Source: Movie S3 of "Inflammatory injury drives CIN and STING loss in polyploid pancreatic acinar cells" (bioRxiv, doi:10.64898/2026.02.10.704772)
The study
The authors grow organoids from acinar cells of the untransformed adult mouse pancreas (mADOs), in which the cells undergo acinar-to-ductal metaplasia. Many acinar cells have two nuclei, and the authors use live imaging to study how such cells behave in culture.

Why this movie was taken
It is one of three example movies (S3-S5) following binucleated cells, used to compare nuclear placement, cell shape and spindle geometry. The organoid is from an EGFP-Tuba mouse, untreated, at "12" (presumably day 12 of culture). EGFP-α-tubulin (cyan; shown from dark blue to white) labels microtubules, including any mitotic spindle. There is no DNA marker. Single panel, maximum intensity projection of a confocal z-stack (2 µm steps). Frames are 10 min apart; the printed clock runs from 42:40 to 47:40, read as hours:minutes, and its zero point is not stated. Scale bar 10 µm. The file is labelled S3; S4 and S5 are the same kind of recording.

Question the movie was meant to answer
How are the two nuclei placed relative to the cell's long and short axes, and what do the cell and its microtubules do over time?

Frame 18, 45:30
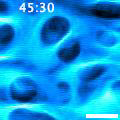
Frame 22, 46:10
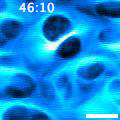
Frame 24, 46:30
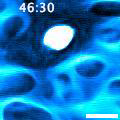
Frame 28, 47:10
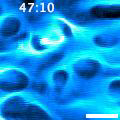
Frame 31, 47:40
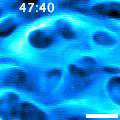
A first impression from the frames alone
Branched array with possible extra foci becomes one compact spindle within 10 minutes. Seen: at 46:20 the array has a forked end, a simpler opposite end and a separate bright fleck inside the outline of the upper nucleus. By 46:30 there is one compact saturated mass. Inference: this may be a transient multipolar intermediate rescued by pole clustering, catching the point at which the bipolar and multipolar fates diverge. The fleck could instead be microtubules invading the nucleus, chromatin-driven nucleation, or an out-of-plane aster. Clustering of extra centrosomes is known in other cells with extra centrosomes; whether it happens here is unproven.

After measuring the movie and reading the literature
Branched microtubules at mitotic entry precede one spindle
In one pancreatic cell with two nuclei, a branched microtubule bundle and a small bright spot are replaced within one 10-minute interval by a single compact spindle, but the movie cannot show whether this was ordinary spindle assembly or the brief rescue of a multi-poled spindle.

A cell with two nuclei is expected to carry extra centrosomes, so it must gather them at two poles or risk pulling its chromosomes several ways. The first reader saw a branched microtubule array and a bright fleck as the nuclear envelopes opened, then one compact spindle ten minutes later, and asked whether a multipolar spindle had been rescued.

The picture is real, in one cell and one frame. The array in frame 23 is forked at its left end, and a fleck of about 2 x 1 um lies inside the former outline of the upper nucleus. The fleck is about three times the largest local fluctuation in the preceding frames and is not drift. Frame 24 shows one body of 9.4 x 7.1 um, overexposed, so its poles cannot be counted.

The cause is untested, because there is no centrosome or DNA marker. I slightly favour ordinary assembly. The array keeps one axis, 21-35 degrees, from three frames before frame 23 to four frames after it. The fork's brightest point is its vertex, at the place of the left focus one frame earlier, and its arms dim outwards, as expected of microtubules leaving one pole region around two nuclei. The upper nucleus has opened before the lower, so the fleck may be microtubules entering it; this is inference.

Two checks weaken that preference. A band between the nuclei is no sign of a bipolar outcome: S5 has one and then becomes multipolar, though its axis does not persist as in S3. And the outline test that finds no third corner in most S3 settings also misses a plainly multipolar S5 frame at several settings, so its negative counts little. S5 also has flecks over a nucleus before its extra poles appear.

The sister movies show the known process. In S4 three separated foci lead to a three-cornered spindle, then a bipolar one. Of two sister movies, one resolves to bipolar and one stays multipolar.

The source paper reports clustering rescue in cells with nuclei along the long axis, with S4 as example, and captions S3 as short-axis with long-axis division. Figures 1, 2, S1, S2 and S3 were opened; none shows S3's microtubules. Pole coalescence is well documented elsewhere, as is the rapid loss of residual microtubules when the nuclear barrier dissolves.

Verdict: observation confirmed; interpretation undecided. If the multipolar reading were right, the only new part would be a very brief version in one short-axis cell. Faster imaging with a centrosome label at lower exposure would decide.

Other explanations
1. Brief multipolar intermediate resolved by clustering (first reader), about 32%, raised from my first draft. For: S4 does this in the same kind of cell (1 of 2 sister movies); S5 shows a band and flecks before a multipolar spindle; centrosome signals lie near the inter-nuclear space (Fig 2C). Against: axis held from before NEB; fork tips not focal, unlike S4 frame 8 with three separated foci of 641, 631, 595. The lack of a third corner in frame 24 is only weak evidence: the same test finds corners in S4 frame 9 and S5 frame 8, but misses the plainly multipolar S5 frame 10 at thresholds 260-300, and all S5 frame 10 settings with extra blur.
2. Third aster above or below the upper nucleus that joins a pole without any multipolar spindle, about 15%. For: S5 frame 6 flecks. Against: no bright spot over the upper nucleus in frames 14-22, maxima at most 286.
3. Fleck from another cell in projection, compression or noise, about 3%. Against: 188 vs at most 60, both colour planes, timing exactly at NEB.
Timing between z-planes could distort the fork; not testable.

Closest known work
Nearest: the source preprint 10.64898/2026.02.10.704772 (opened): same cells, clustering rescue already reported for long-axis cells. Left as new only if the multipolar reading held: a very brief version in 1 short-axis cell; not shown.
PMC2719800 (opened): multipolar prometaphases become bipolar by pole coalescence in colorectal cancer cells; has centrosome and kinetochore staining, which S3 lacks.
PMC3208627 (opened): clustering or inactivation keeps induced binucleated/tetraploid MEFs bipolar.
PMC11287020 (opened): tetraploid cell lines differ in clustering, 2:2 or 1:3.
PMC6422193 (opened): transient multipolar spindles with extra centrosomes.
PMC5778756 (opened): interphase microtubules are lost quickly when the nuclear barrier dissolves; matches the abrupt switch in frame 24.
PMC10791920 (opened): prophase centrosomes sit on the shortest nuclear axis in RPE-1; mononucleated.

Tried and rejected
Band before NEB as proof of a bipolar layout: withdrawn, S5 has one and goes multipolar. Contour-corner test: downgraded. With simulated overexposure (lower thresholds, extra blur) S4 frame 9 keeps only a small defect (6-24 px area, depth 1.0-3.0 px), S4 frame 10 and S5 frame 10 often give none, S5 frame 8 stays strongly positive, and S3 frame 24 is negative at most settings but positive at 200 (blur 0.6) and marginal at 230 (blur 1.2). A minor bump near -95 deg in the frame-24 radius plot is unresolved. Counting poles inside frames 24-27: impossible, overexposed, block compression. Fleck precursor before NEB: none. Drift: rejected. The S4 part of the band measurement was mostly cut off in the output; by eye S4 frames 5-7 have no inter-nuclear band. One script failed in a check and was rerun in a check.

